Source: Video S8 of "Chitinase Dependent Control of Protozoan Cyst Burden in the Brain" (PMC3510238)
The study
The authors study how mouse macrophages respond to the cyst stage of the parasite Toxoplasma gondii, which persists in the brain. They purify cysts (Me49 strain) from brains of infected mice, add them to cultured bone marrow-derived macrophages, and film them in 96-well plates at 37°C and 5% CO2.

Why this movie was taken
It is one of a set comparing macrophages of different genotype or pre-treatment. Here the macrophages are from wild-type mice and were pre-treated with LPS and IFN-γ (classical activation) before cysts were added. Single greyscale panel; no fluorescent marker is mentioned in the caption. The paper describes cysts as distinctly spherical; nothing is labelled in the frames. One image every 10 min. The caption says 16 hours, but 87 frames at that interval would cover only about 14.3 hours, so the exact duration is unsure. No clock or scale bar is visible.

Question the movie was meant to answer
How do macrophages pre-treated this way behave around a cyst, and what, if anything, happens to the cyst over the recording?

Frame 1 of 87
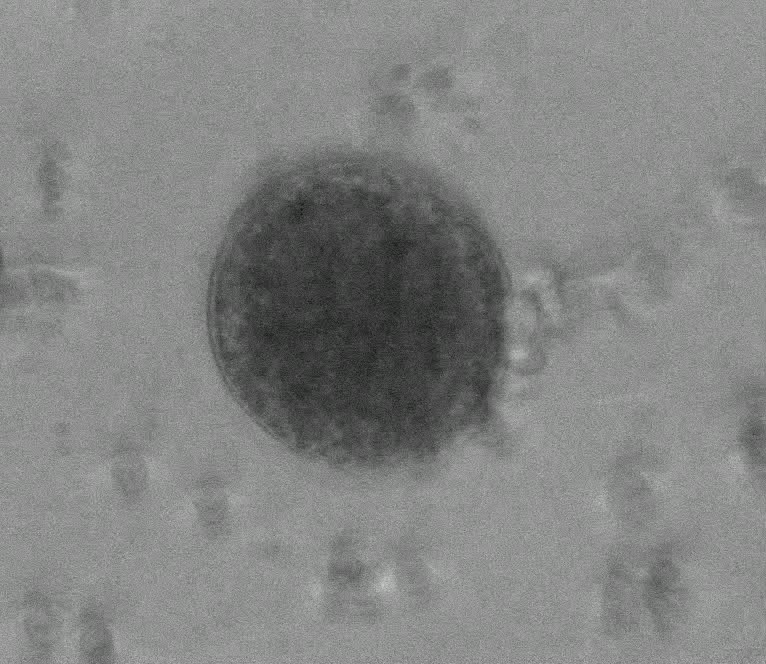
The large sphere is almost certainly a Toxoplasma tissue cyst, a store of slow-growing bradyzoites sealed behind a glycan-rich wall. In the brain a cyst normally sits inside a living neuron, but purification has left this one exposed to the macrophages directly. Its contents look dense and finely granular, as expected of tightly packed parasites, although single bradyzoites cannot be resolved. The smooth, continuous double contour along much of its edge probably marks the wall, and no breach or spill is visible, so the cyst appears intact at the start.

LPS and IFN-γ push macrophages toward classical activation. In other work, such cells make nitric oxide and use IFN-γ-induced GTPases to attack parasite vacuoles inside their own cytoplasm. This target is outside the cell and much larger than the neighbouring cells, so one macrophage could hardly engulf it. The experiment therefore asks whether cells primed this way gather on the cyst and damage its wall, or leave it alone.

One probable macrophage already abuts the cyst, with an irregular, refractile body at the wall and a process trailing away from it. Other cells lie scattered and blurred, probably in a different focal plane. A single frame cannot distinguish deliberate recruitment from chance contact.

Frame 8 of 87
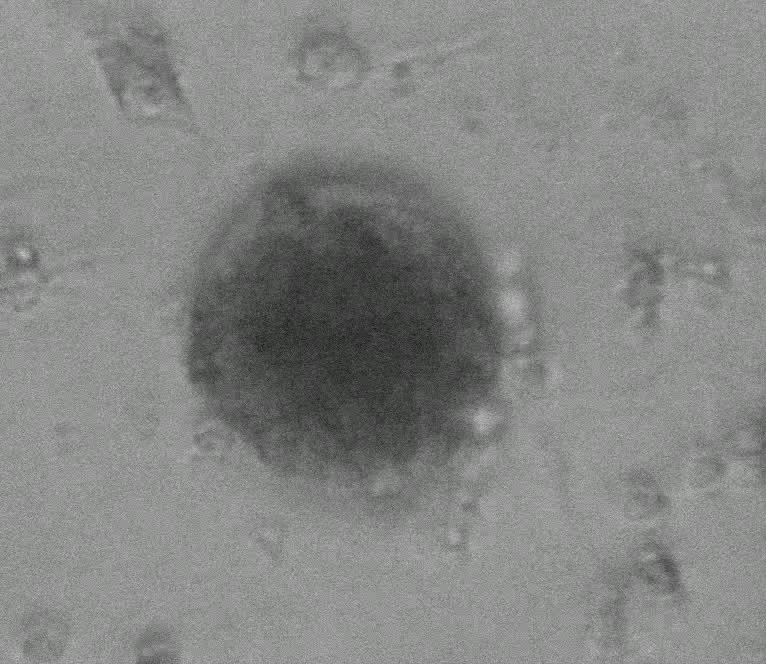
Macrophages are now working along the cyst's surface, though only some of the nearby cells have joined in. Over roughly 70 minutes, the refractile cell material first seen at one side persists and changes shape while extending along the lower flank, and a small rounded cell on the opposite side comes to rest against the margin. Sustained contact makes chance touching less likely. An elongated cell above the cyst only probes: after 30-40 minutes its short process appears to reach the upper margin, then pulls back, so there is no clear field-wide chemotaxis yet.

The cyst stays roughly spherical and dense, with no visible spill of bradyzoites. Its crisp double contour is lost almost at once while surrounding cells sharpen, which points to a focus shift more than wall breakdown. A paler rim around the dark core, clearest along the upper margin, and an uneven outer edge are also visible. These could be thin macrophage sheets spreading over the wall, probably through actin-driven lamellipodia, but defocus or slight shrinkage of the contents could look similar.

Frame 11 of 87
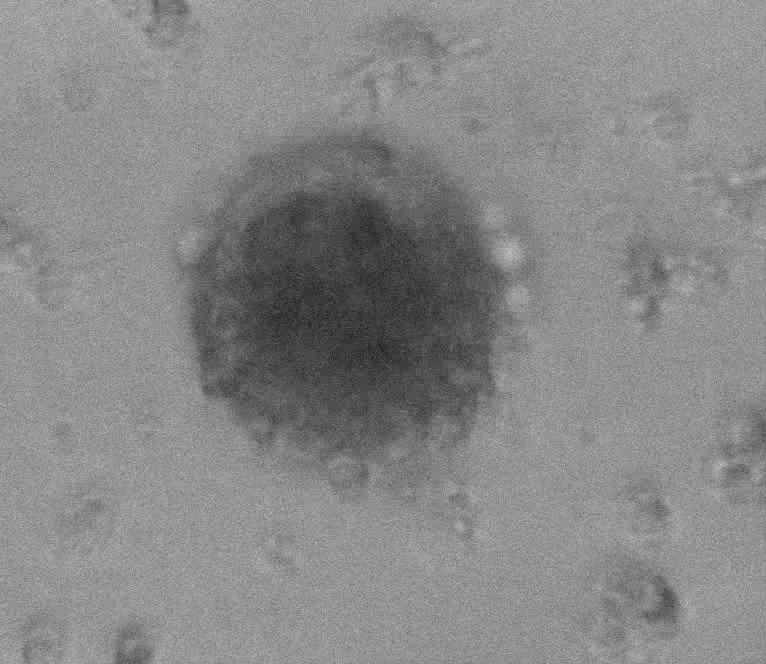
Macrophages have probably just pulled on the cyst for the first time. In the last 10 minutes it jumps by about a tenth of its diameter toward its upper margin while small landmarks on the dish stay put. A dark bump and then a refractile body had appeared at that margin over the preceding 20 minutes, and the refractile bodies on the flank travel with the cyst. Attached cell material gripping and contracting would fit this order, though a push from below or fluid drift is possible.

Contacts elsewhere change quickly. The small rounded cell on the lower flank loses its separate outline within 10-20 minutes, as if flattening against the margin, and by the end rounded bodies sit at the lower edge and on the flank opposite the long-standing contact. At one image per 10 minutes, I cannot tell new arrivals from relocating cells. Recruitment remains selective: an angular cell to the upper left withdraws within 10 minutes, while the elongated cell above lingers without joining.

The cyst outline is lumpier, and the paler zone around the core has widened at the top. A thicker macrophage coat or contents pulling back from the wall could explain this; changing focus limits the choice. No free parasites are visible.

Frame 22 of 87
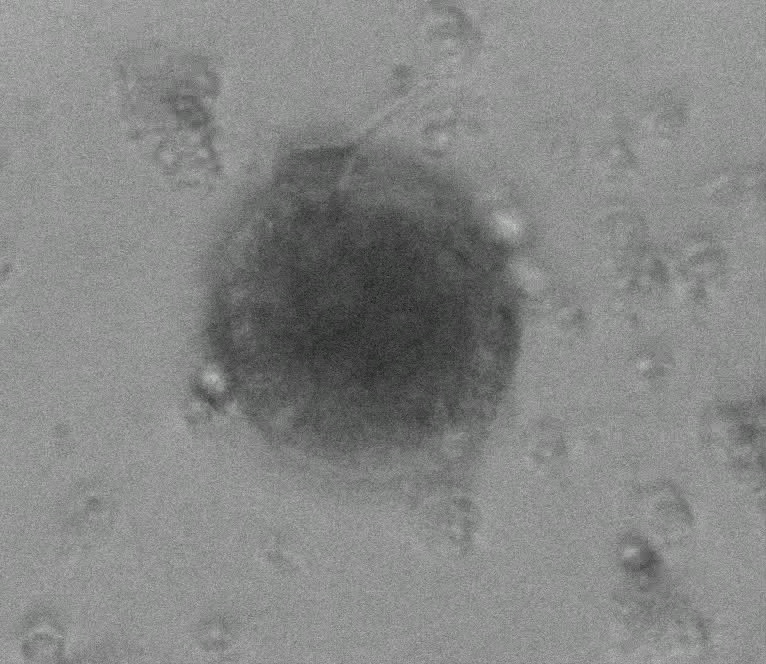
A macrophage has now joined the cyst, the clearest recruitment so far. The elongated cell above it lingers for about an hour, then makes contact and within another 10-20 minutes pulls its body onto the upper margin. It flattens there into an angular sheet, while a thin, straight process still runs back along its approach. That shape suggests a front gripping the wall and a rear slow to let go, probably actin-driven adhesion with a retraction tail.

The cyst rocks before settling. It creeps slightly further up, then slips back toward its lower side and sideways by about a seventeenth of its diameter as the new cell makes contact, so the first contact brings no lasting pull toward that cell.

Attachment elsewhere is dynamic: small cells gather on the lower flank and change shape, while the refractile bodies opposite stay put. A second macrophage nears the top but remains separate.

The cyst keeps its size and dense core and looks rounder again, weakening the case for progressive shrinkage of its contents. No free parasites are visible, so contact has not yet visibly damaged it.

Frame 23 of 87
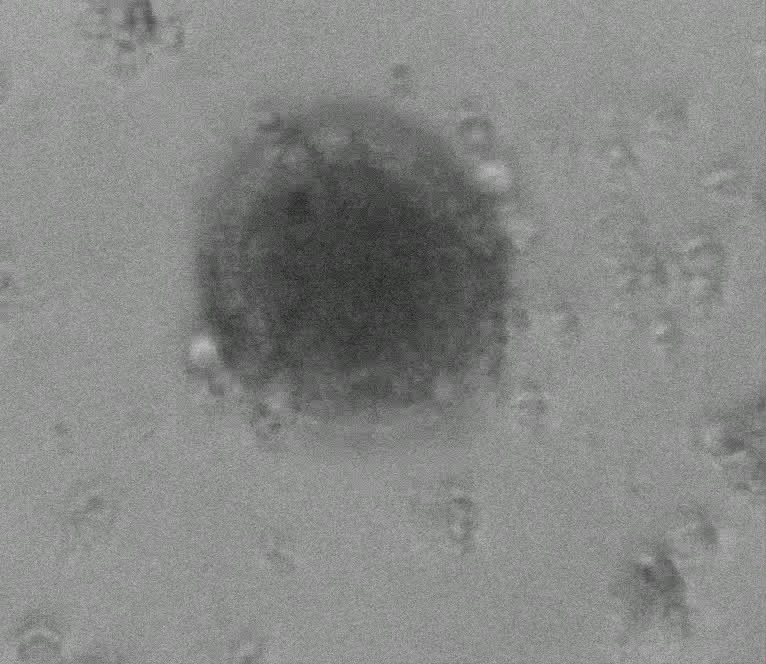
The cyst itself has been shifted, probably because a macrophage gripping it pulled it. Within one 10-minute interval it moves roughly an eighth of its diameter toward the side where that cell had spread, while small bodies on the dish stay put, so this is real displacement. The refractile bodies on both flanks travel with it, which supports firm attachment to the wall. Meanwhile the straight process disappears and the angular sheet gives way to small granular bodies at the upper margin. Actomyosin contraction of an anchored process could do both, although the path is not exactly along its line, and a push or fluid drift of a loosely held cyst is possible.

The second macrophage that had neared the top moves away instead of joining. One body below the cyst stays behind on the dish, so I probably overcounted attached cells on the lower flank.

The cyst remains rounded and dense, with no visible parasite spill: it has been moved without obvious rupture.

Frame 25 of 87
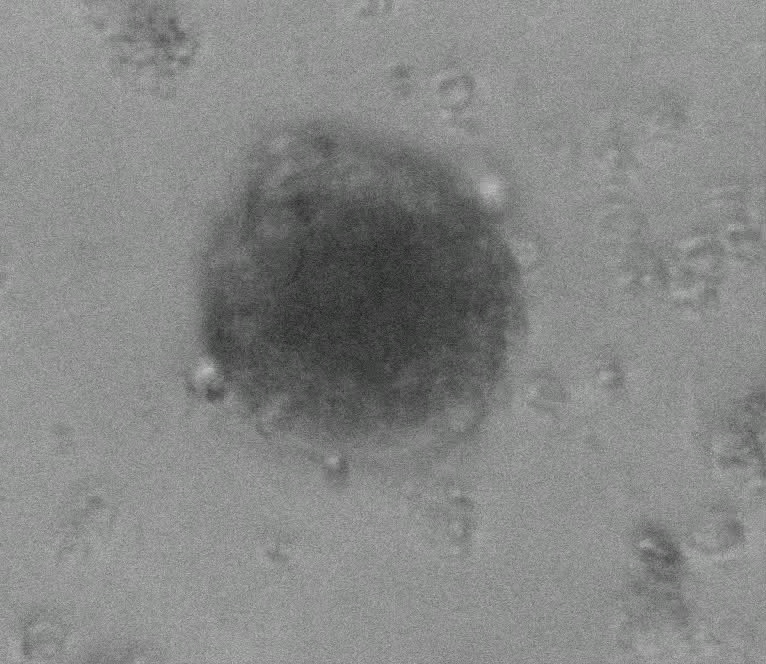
The cyst slips back over 20 minutes, by roughly a fourteenth of its diameter and opposite to its recent jump, while nearby landmarks on the dish stay put. The macrophage pull is therefore probably intermittent: an attached cell contracts, then loosens its grip or is opposed by others. A loosely held cyst rocking or drifting would look similar. The refractile bodies on both flanks move with it, so they still seem attached.

Along the upper margin, the pale zone widens and an angular, granular shoulder reappears at the upper left, probably the macrophage sheet spreading again after contraction. A tilt of the cyst or contents shifting from the wall could also give this off-centre look.

Contact remains selective. A small rounded cell beside the upper right margin moves away, while a small body at the lower edge either crawled along the wall or newly arrived.

The cyst stays dense with no visible parasite spill, so handling has not yet become visible wall damage.

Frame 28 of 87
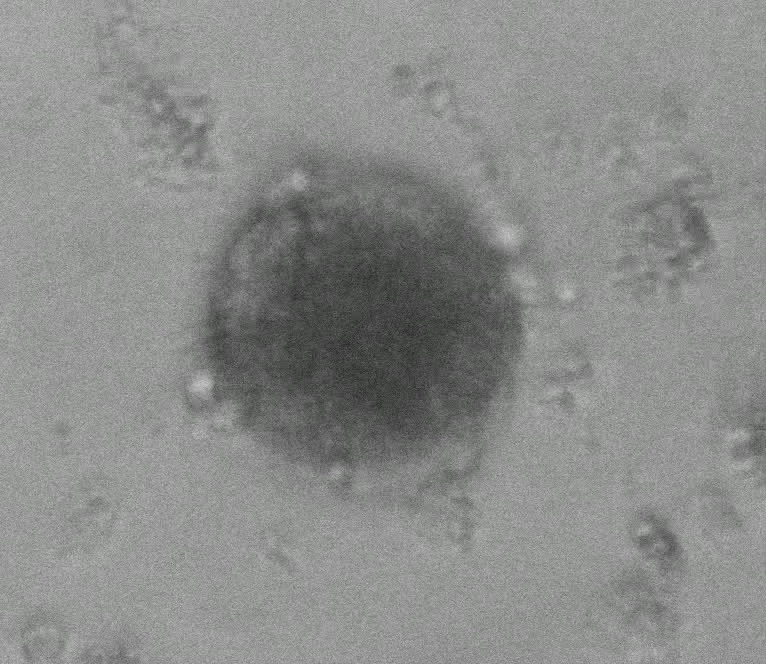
Another macrophage is migrating toward the cyst from the upper left. Over 30 minutes its granular body advances stepwise to just short of the wall, trailing elongated material along its path. This looks like a front that protrudes while the rear releases slowly, and the direct route fits chemotaxis, but a single approach could be chance. The large macrophage on the right changes shape repeatedly without clearly closing in, so recruitment is still selective.

The cyst keeps slipping away from its upper margin while small landmarks stay put, consistent with fading traction or passive settling. The upper refractile bodies shift further than the one at lower left, so the cyst may also be rolling, or its attached coat rearranging. The dense core now lies nearer the lower margin as the pale crescent there narrows, so tilt or focus may explain the uneven rim I attributed to a spreading sheet. These refractile bodies are far smaller than the arriving cell and may be cell fragments or processes, not whole macrophages as I implied.

No free parasites are visible.

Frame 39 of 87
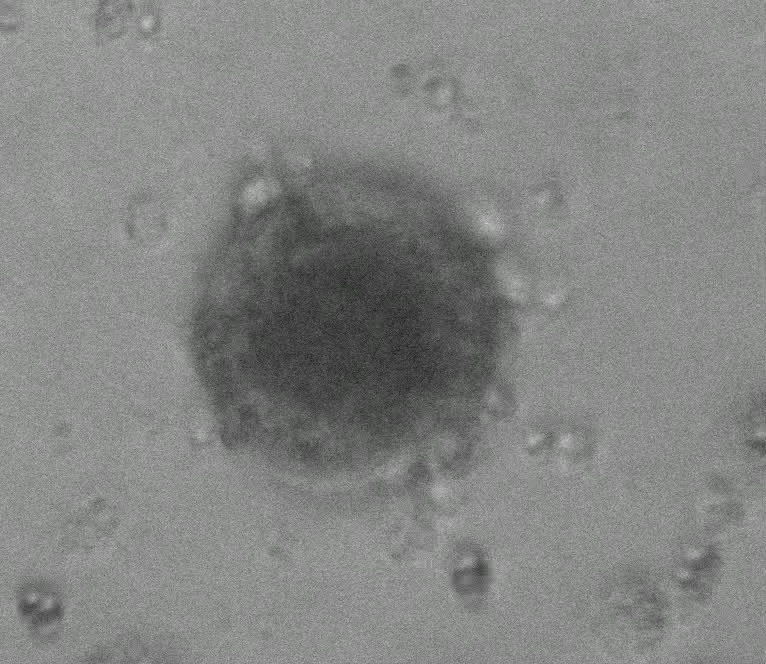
A large macrophage has crossed to the cyst, probably by crawling around its flank. The granular cell on the right, which I described as not clearly closing in, lingers and changes shape beside the flank for about an hour. It then moves down and within another 20-30 minutes reaches the lower right margin as an irregular, ruffled body. Ten minutes later its separate outline is gone, leaving granular material at the wall and small bodies nearby. It may have flattened over or under the cyst, but it could also have left between images.

At the same place and time a smaller, compact cell closes in from below, touches the wall through a dark strand and backs off by the end, so two cells probe one site and at most one stays.

The upper-left macrophage instead turns back before visible contact, weakening my suggestion of chemotaxis there. A refractile body nevertheless persists at that margin beside an angular edge, consistent with continued attachment, whereas the large body at the lower left is lost in the last 10 minutes.

The new contact barely moves the cyst, so the arrival seems to carry little net traction. Its rim is more mottled, suggesting a thicker cell coat, although contents withdrawing from the wall remains possible. Cyst size barely changes, and no released parasites are visible.

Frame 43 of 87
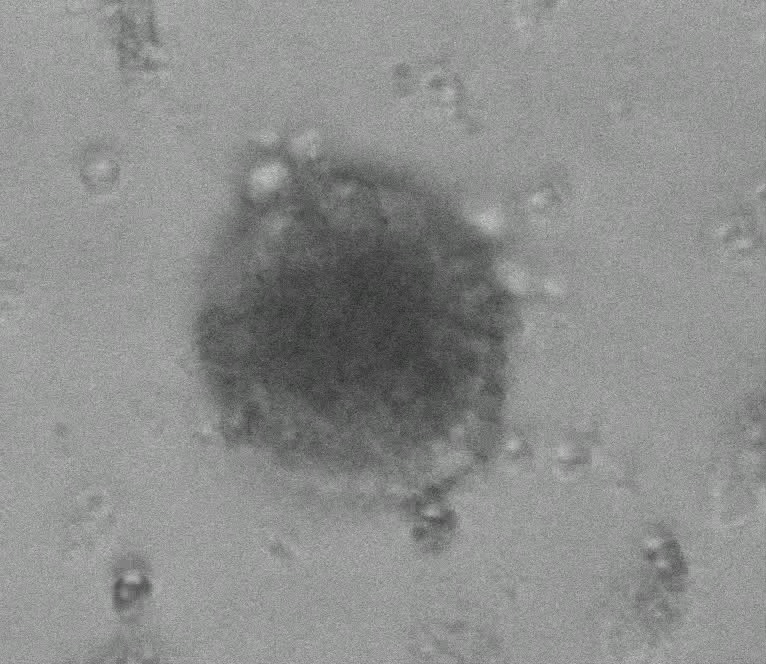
Macrophage material is probably spreading further over the cyst, and another cell is joining it. A compact cell below the cyst holds its distance for about 30 minutes, then closes in within 10 and touches the lower right margin through a dark strand. The strand runs up into a corner on the cyst's edge, as if an attached cell's sheet and the newcomer had met under tension, though which cell made it is unclear. The adjoining flank has become straighter and granular, making it less likely that the large macrophage simply left.

In the last 20 minutes, the smooth pale crescent below gives way to mottling while nearby dish landmarks look unchanged. That favours a thickening coat over a focus shift, although cyst rotation or changes in its contents remain possible. The refractile cluster at the upper left creeps upward while the right-hand bodies barely move, suggesting the coat is rearranging. The cyst stays in place at similar size, with no visible parasite release.

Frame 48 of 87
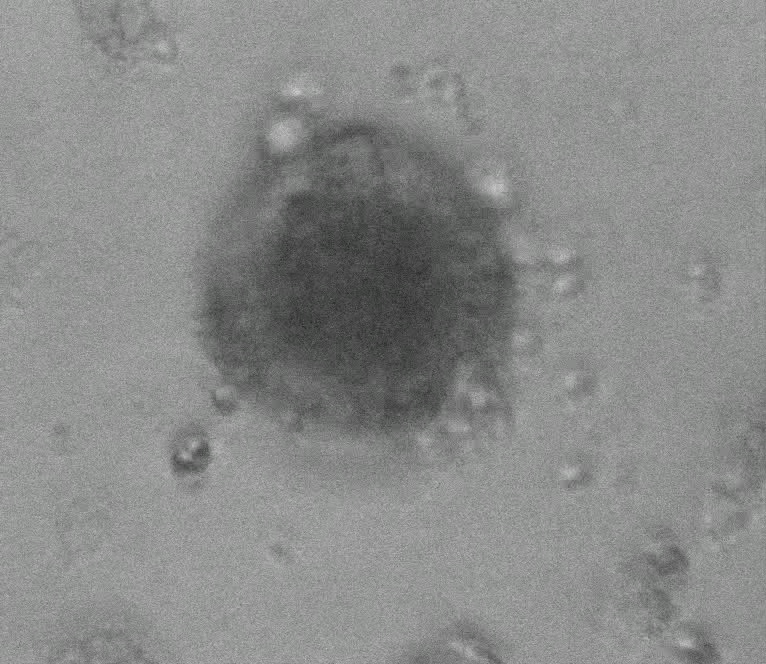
Macrophage traction has probably moved the cyst again, this time toward its upper margin. A rounded body emerges there partway through the interval, and the attached coat bulges upward. Over the last 20 minutes the cyst then rises by roughly an eighth of its diameter in two unequal steps, the larger one last, while landmarks on the dish stay put. This order fits an anchored cell spreading and then contracting, with tension building over tens of minutes, though pushing from below or passive drift remains possible.

Contact below is short-lived. The compact cell I described as joining backs off within 10 minutes. An elongated body then spans from the cyst's lower right corner to it before a cell leaves downward, so this was probably a macrophage probing and detaching. Another compact cell reaches the lower left margin but is left behind when the cyst moves.

Small refractile bodies accumulate on the lower right margin and beside the right flank. Cell fragments or small cells seem likelier than parasites, since the cyst keeps its size and dense core, but limited leakage cannot be excluded.

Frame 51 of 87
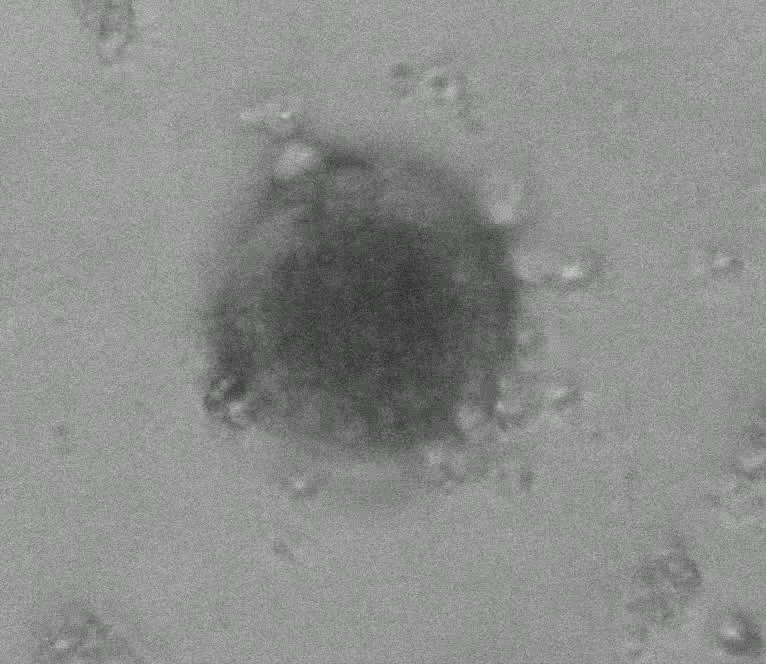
Macrophage grip on the upper margin probably relaxes again, letting the cyst settle partway back after its jump. It drifts downward by about a twelfth of its diameter over 30 minutes, mostly in the last 10, carrying the flank bodies with it while dish landmarks stay put. A dome-shaped body stands out at the top after 20 minutes, then flattens to a dark line as the cyst slips. That fits an attached sheet bulging and then losing tension, but passive settling remains possible.

I called the compact lower-left cell left behind; it crawls back to the wall within 10 minutes, shifts outward, then returns as a more granular body, so contact is renewed but not yet firm.

The refractile bodies on the right flank form a short outward row, and those at lower right regroup, briefly becoming more numerous. They could be beaded processes or fragments; without a scale, size alone cannot exclude parasites. The cyst's unchanged size and dense core argue against major rupture.

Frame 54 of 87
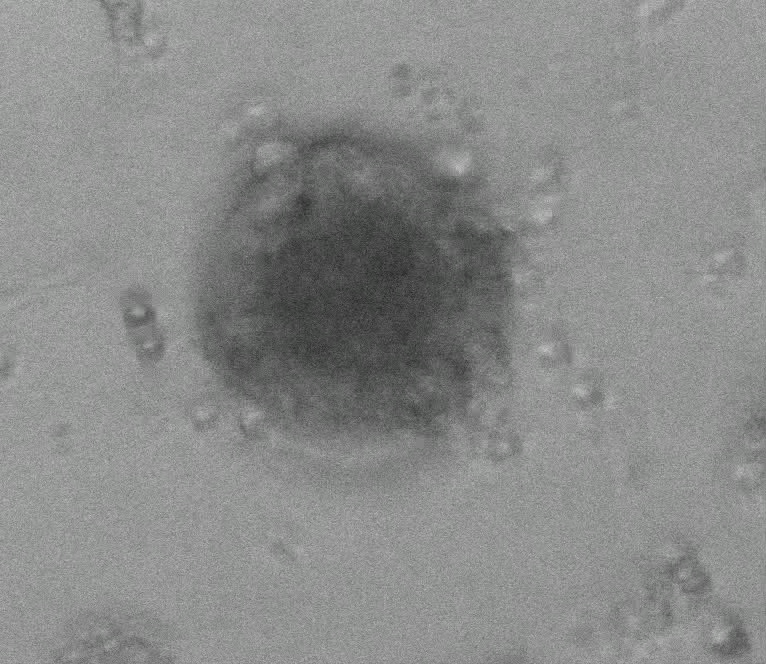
The upper coat probably regains its grip: within 10 minutes its dome returns and the cyst rises by about a sixteenth of its diameter, undoing its last slip, then holds. Rounded compartments separated by dark lines persist there, probably overlapping cell bodies or blebs. The right-shoulder body moves up around the margin further than the cyst does, mostly in the first 10 minutes, so the coat is crawling or the cyst is rolling.

The lower-left macrophage lets go, so its renewed contact was another brief probe. It stays at the wall for 10 minutes, stretches outward into a two-lobed body, then crawls clear over the next 10-20 minutes, leaving small refractile bodies at the margin. The cyst barely shifts as it leaves, so this cell probably carried little traction. The two lobes could also be two small cells travelling together.

Pale, granular gaps now notch the lower right of the dark core. Overlying macrophage material or early local loss of contents could explain this; the cyst's similar size and dense centre argue against major rupture.

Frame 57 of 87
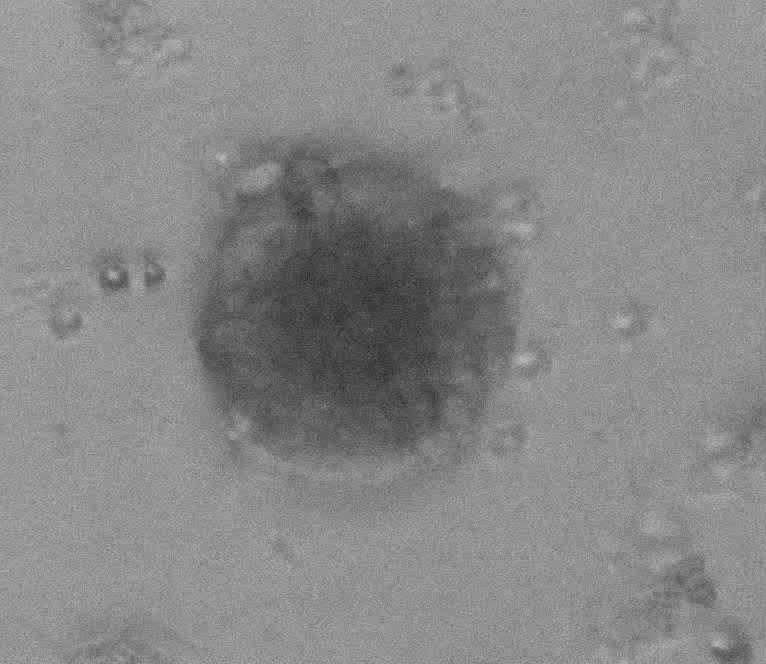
The upper macrophage coat keeps its hold but probably loses tension again. The cyst settles by about a twentieth of its diameter, mostly in the first 10-20 minutes, while dish landmarks stay put. The coat is still remodelling: the right-shoulder refractile body fades as if flattening or leaving focus, and by the end a rounded compartment with dark borders stands beside an elongated refractile body at the upper left.

The jagged right flank becomes rounder and the pale gaps at the lower right grow less distinct, which favours shifting macrophage material or cyst rotation over the local loss of contents I raised.

I described one two-lobed cell at the left; its halves end up clearly apart, so they are probably two small cells, though bodies carried by a thin, barely visible macrophage remain possible. On the right, one small body moves outward while its neighbour stays by the wall, so these bodies are not a single rigid attachment. Larger granular cells appear farther out without touching the cyst. It stays dense and similar in size, with no clear rupture.

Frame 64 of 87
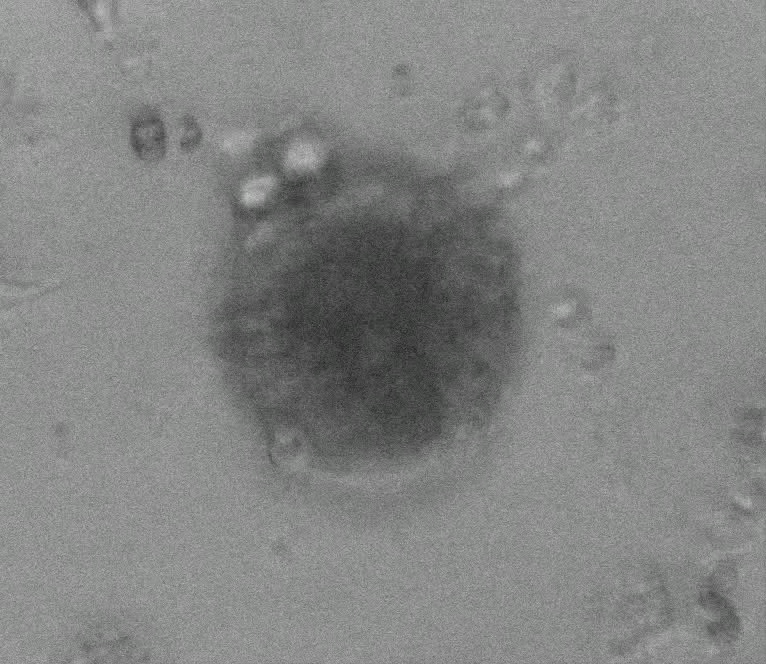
Small macrophage-like cells are gathering around the cyst's upper end while the attached coat there swells. The left-hand bodies I described as clearly apart climb beside the flank, mostly in the first 20-40 minutes, swapping positions as they go; a third joins by 50 minutes, and at least two end beside the upper-left coat. Staying together revives the idea that one thin macrophage carries them, though small cells migrating in company would look similar.

Within the coat, elongated bodies become rounder, brighter and more protruding. Cells rounding up or blebbing could do this; bodies rising out of focus would also brighten, and parasites cannot be excluded.

A granular group also closes in toward the right shoulder, ending with a string of bodies between it and the wall, possibly a process making contact. Lower on that side, paired bodies drift off the wall, so attachment remains uneven.

The cyst barely shifts, suggesting little net traction. Its size and dense core persist, without obvious rupture.

